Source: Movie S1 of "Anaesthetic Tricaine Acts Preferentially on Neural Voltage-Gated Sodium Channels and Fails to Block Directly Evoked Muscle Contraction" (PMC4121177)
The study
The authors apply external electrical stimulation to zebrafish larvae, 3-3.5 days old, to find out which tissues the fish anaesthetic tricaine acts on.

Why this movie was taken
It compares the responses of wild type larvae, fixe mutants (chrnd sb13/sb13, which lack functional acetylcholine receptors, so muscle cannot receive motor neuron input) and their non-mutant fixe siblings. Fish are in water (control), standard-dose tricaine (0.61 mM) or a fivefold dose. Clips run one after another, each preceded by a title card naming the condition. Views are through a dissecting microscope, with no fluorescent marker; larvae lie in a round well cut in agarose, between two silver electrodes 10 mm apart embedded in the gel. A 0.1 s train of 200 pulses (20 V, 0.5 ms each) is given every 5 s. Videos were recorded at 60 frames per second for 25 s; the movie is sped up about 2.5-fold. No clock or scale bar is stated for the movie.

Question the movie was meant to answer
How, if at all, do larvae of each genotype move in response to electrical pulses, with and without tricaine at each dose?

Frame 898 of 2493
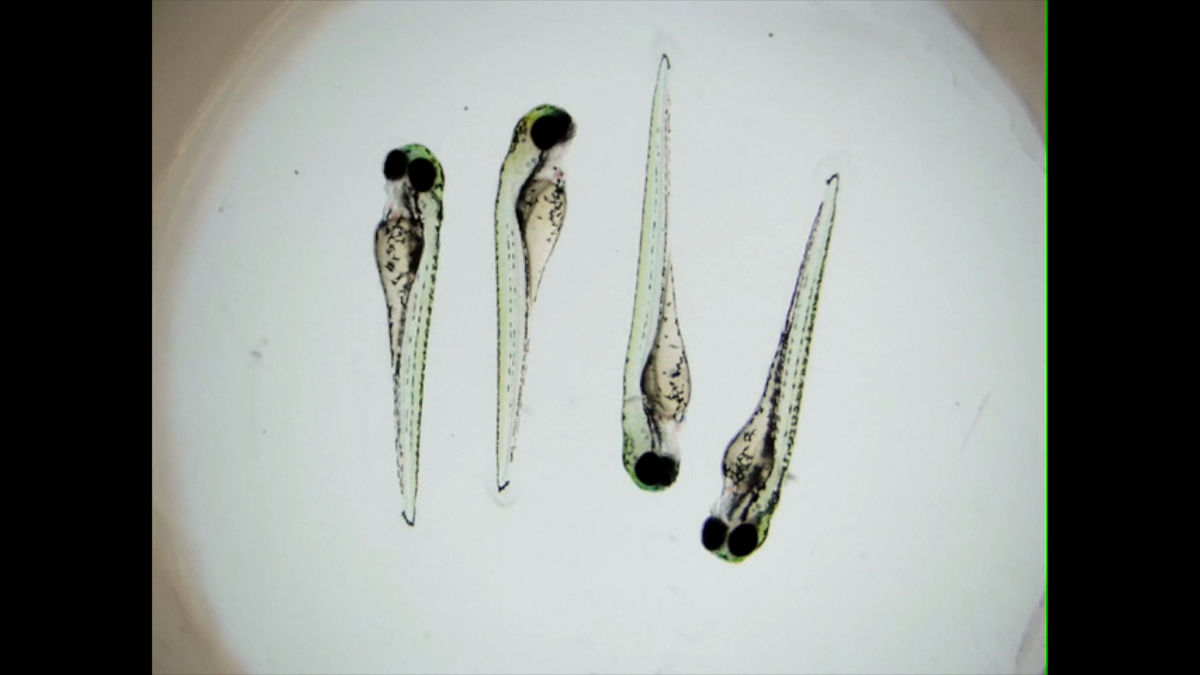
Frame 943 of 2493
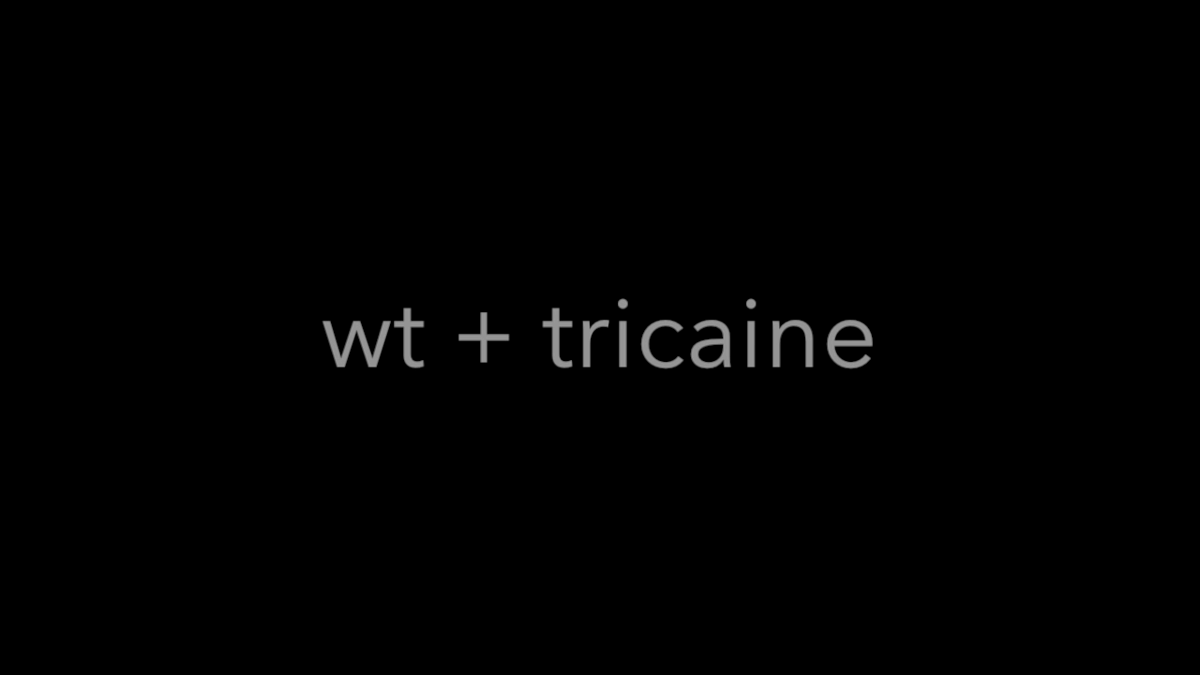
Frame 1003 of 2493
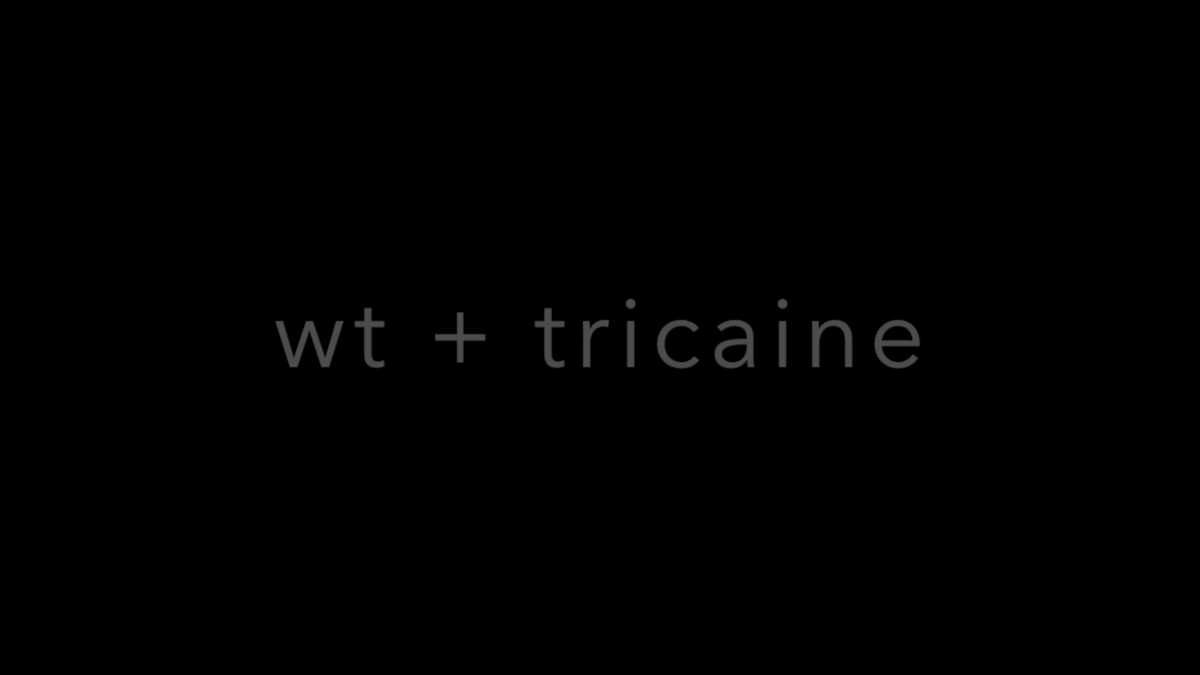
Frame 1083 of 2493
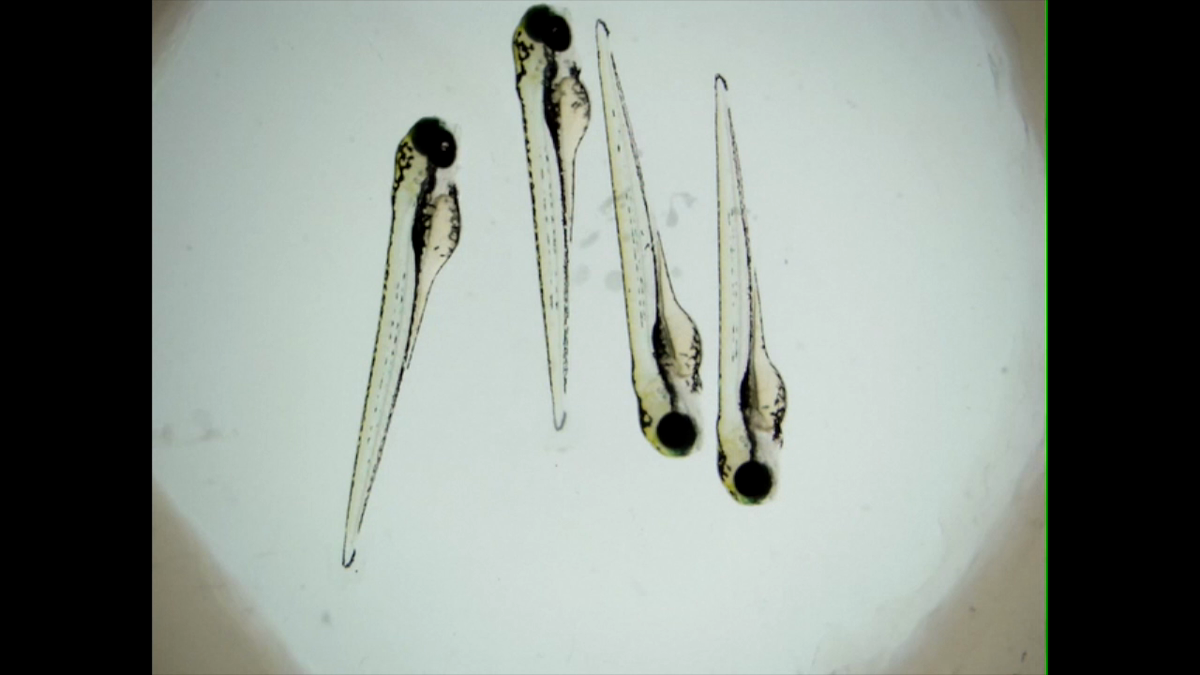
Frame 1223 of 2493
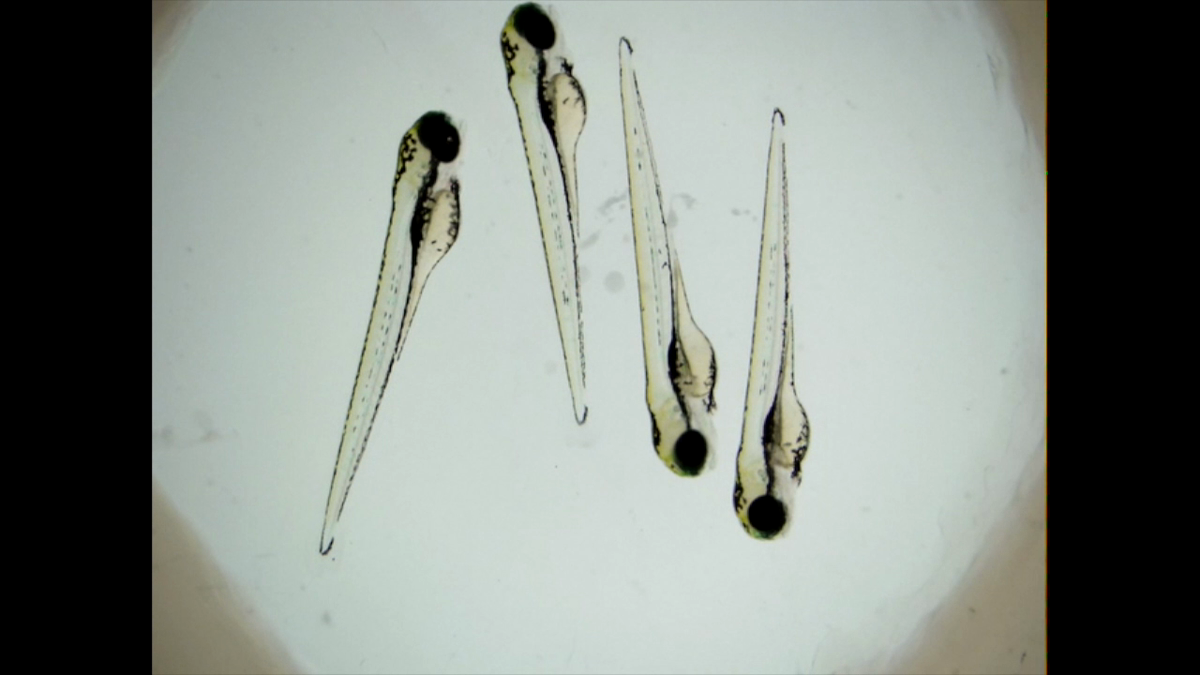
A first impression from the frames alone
Opposite-facing mutants take turns responding to successive trains. Seen: the same-facing pair bows most at the first and third trains and the reversed pair at the second and fourth, in both clips, with a faint echo at fivefold dose (1826, 1888, 1951). The background does not mention alternating polarity. Inference: the stimulator alternates polarity between trains, and aneural muscle responds better to one direction of current along the body. That directionality is unexpected if fibres within each segment were symmetric end to end. It could arise from an uneven distribution of sodium channels or T-tubules, from chevron-shaped segments, or from the tapering body distorting the field. Alternation by the larvae themselves is unlikely, since both members of a pair switch together.

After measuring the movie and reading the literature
Opposite-facing larvae twitch to opposite pulse polarities
In 8 of 8 zebrafish larvae whose muscles cannot receive nerve signals, with or without standard anaesthetic, the twitch was strong at every second pulse train, on opposite trains for opposite-facing fish, most likely because the electrodes swap polarity each time and the body responds better to current in one head-tail direction.

Larvae lacking working acetylcholine receptors cannot be moved by their motor nerves, so their twitch to an electrical pulse train comes from current acting on muscle. The clips each show four such larvae, two facing up the image and two facing down. The first reader saw the pairs taking turns. This is confirmed in 8 of 8 mutants in the two named clips. Without drug the up pair bows 14-16 px at trains one and three and 1.4-2.9 px at two and four; the down pair bows 18-22 px at two and four and 0.8-1.9 px otherwise. In standard tricaine the bends are several-fold smaller and the order is kept, although at the first train the pairs are not well separated.

Outside those clips the pattern is partial. At fivefold dose the mutants' up pair follows at both its trains, the down pair at one of two, at about 0.1 px. Tricaine-treated wild types follow at three of five trains; at an earlier one all four bow. Siblings at fivefold dose show an alternating ratio between pairs, but one down-facing fish dominates throughout.

The guess that polarity alternates is confirmed by the Methods, where electrodes were reversed between trains to avoid electrolysis. What follows is inference: the body responds better to one head-tail direction of current. Stimulator imbalance would make all fish strong together, decimation affects both pairs alike, and belly side does not predict phase. The deciding tests, rotating a larva or logging the voltage, cannot be run here. Up-facing fish are always on the left, and the electrode sign is not shown.

The mechanism is untested. In 4 of 4 undrugged mutants the weak-polarity bend lies further forward than the strong one, and this holds against relaxation frames of similar amplitude. That suggests polarity chooses which region is depolarised. It is not established in drugged mutants, one larva's weak bend reverses sign in mid-trunk, and asymmetry within fibres is not excluded.

The paper states the reversal but neither reports nor plots its effect; both figures pool displacement, and the text describes a strong contraction to each train. The nearest paper opened found a minority of isolated mouse fibres contracting at alternating ends under alternating polarity; polarity also alters threshold in one of two denervated human muscles. What is left as new is the direction preference of the intact larva. It is a modest finding, a new case of polarity-dependent excitation, useful mainly as a caution when quantifying such twitches.

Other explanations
Intrinsic end-to-end asymmetry of fibres or segments (about 0.15-0.2 as mechanism): untested, not excluded; does not by itself predict a forward shift of the bend.
Unequal stimulator output for the two polarities (<0.02 as sole cause): all fish would be strong together; not so in 8 of 8 mutants. It could add to the strong-weak pattern.
Missed peaks from frame decimation (<0.02): pairs share frames; most responses span two or more samples; each fish repeats its phase.
Intrinsic alternation or refractoriness (<0.03): two sets of four fish lock by facing.
Passive electrophoretic or fluid motion (<0.02 as main cause): nearly abolished at 5x in fish the authors state are alive.
Transverse field component (about 0.04): belly side does not predict phase, by eye.
Well position interacting with polarity through electrode chemistry (about 0.05): fully confounded with facing, cannot be excluded.
Transmitter release by direct stimulation of nerve endings: excluded in fixe by the missing receptors (from the paper), not in wild type or siblings.

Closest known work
Nearest: PMC4743112 (opened at passages). Isolated mouse fibres under alternating-polarity field pulses; most contract uniformly to either polarity, 5-20% contract only at alternating ends. Same: polarity decides where contraction occurs. Different: single mouse fibres, symmetric exchange of ends. Left as new: in intact larvae, one head-tail polarity gives a much stronger whole-trunk response.
PMC4458019 (opened at passages): human denervated tibialis anterior needs less current with cathode proximal; extensor digitorum shows no difference. Same: polarity along denervated muscle matters in one of two muscles. Different: surface electrodes, threshold.
PMC8947762 (opened at passages): zebrafish larvae in tricaine stimulated with head to the positive electrode. No comparison of directions in the passages returned.
PMC11412220 (title and opening only): pulsed-current twitch thresholds in carp with intact nervous systems.
PMC4121177: the source, opened.
Polarity-dependent Mauthner-cell activation in zebrafish is a lead from memory; two searches did not find it, and older electrofishing work is poorly covered by this search.

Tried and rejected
Rejected: decimation artefact, frame jitter (head-tail chord; rotation and translation fitted out), stimulator imbalance as sole cause, belly-side orientation. Whole-frame difference was too contaminated by jitter and compression. Axial shortening was inconclusive because fish roll. Wt + tricaine profiles contain registration failures (fish 4 at 1226) and were not used; its first train could not be segmented. Results against the reading: wt + tricaine at ~1103; fixe + 5x at ~1761; weak pair separation at 1416; no exchange of rank in sib + 5x; no clear forward shift in drugged mutants; fish 2's weak-polarity bend in mid-trunk has opposite sign to its strong bend, unexplained.

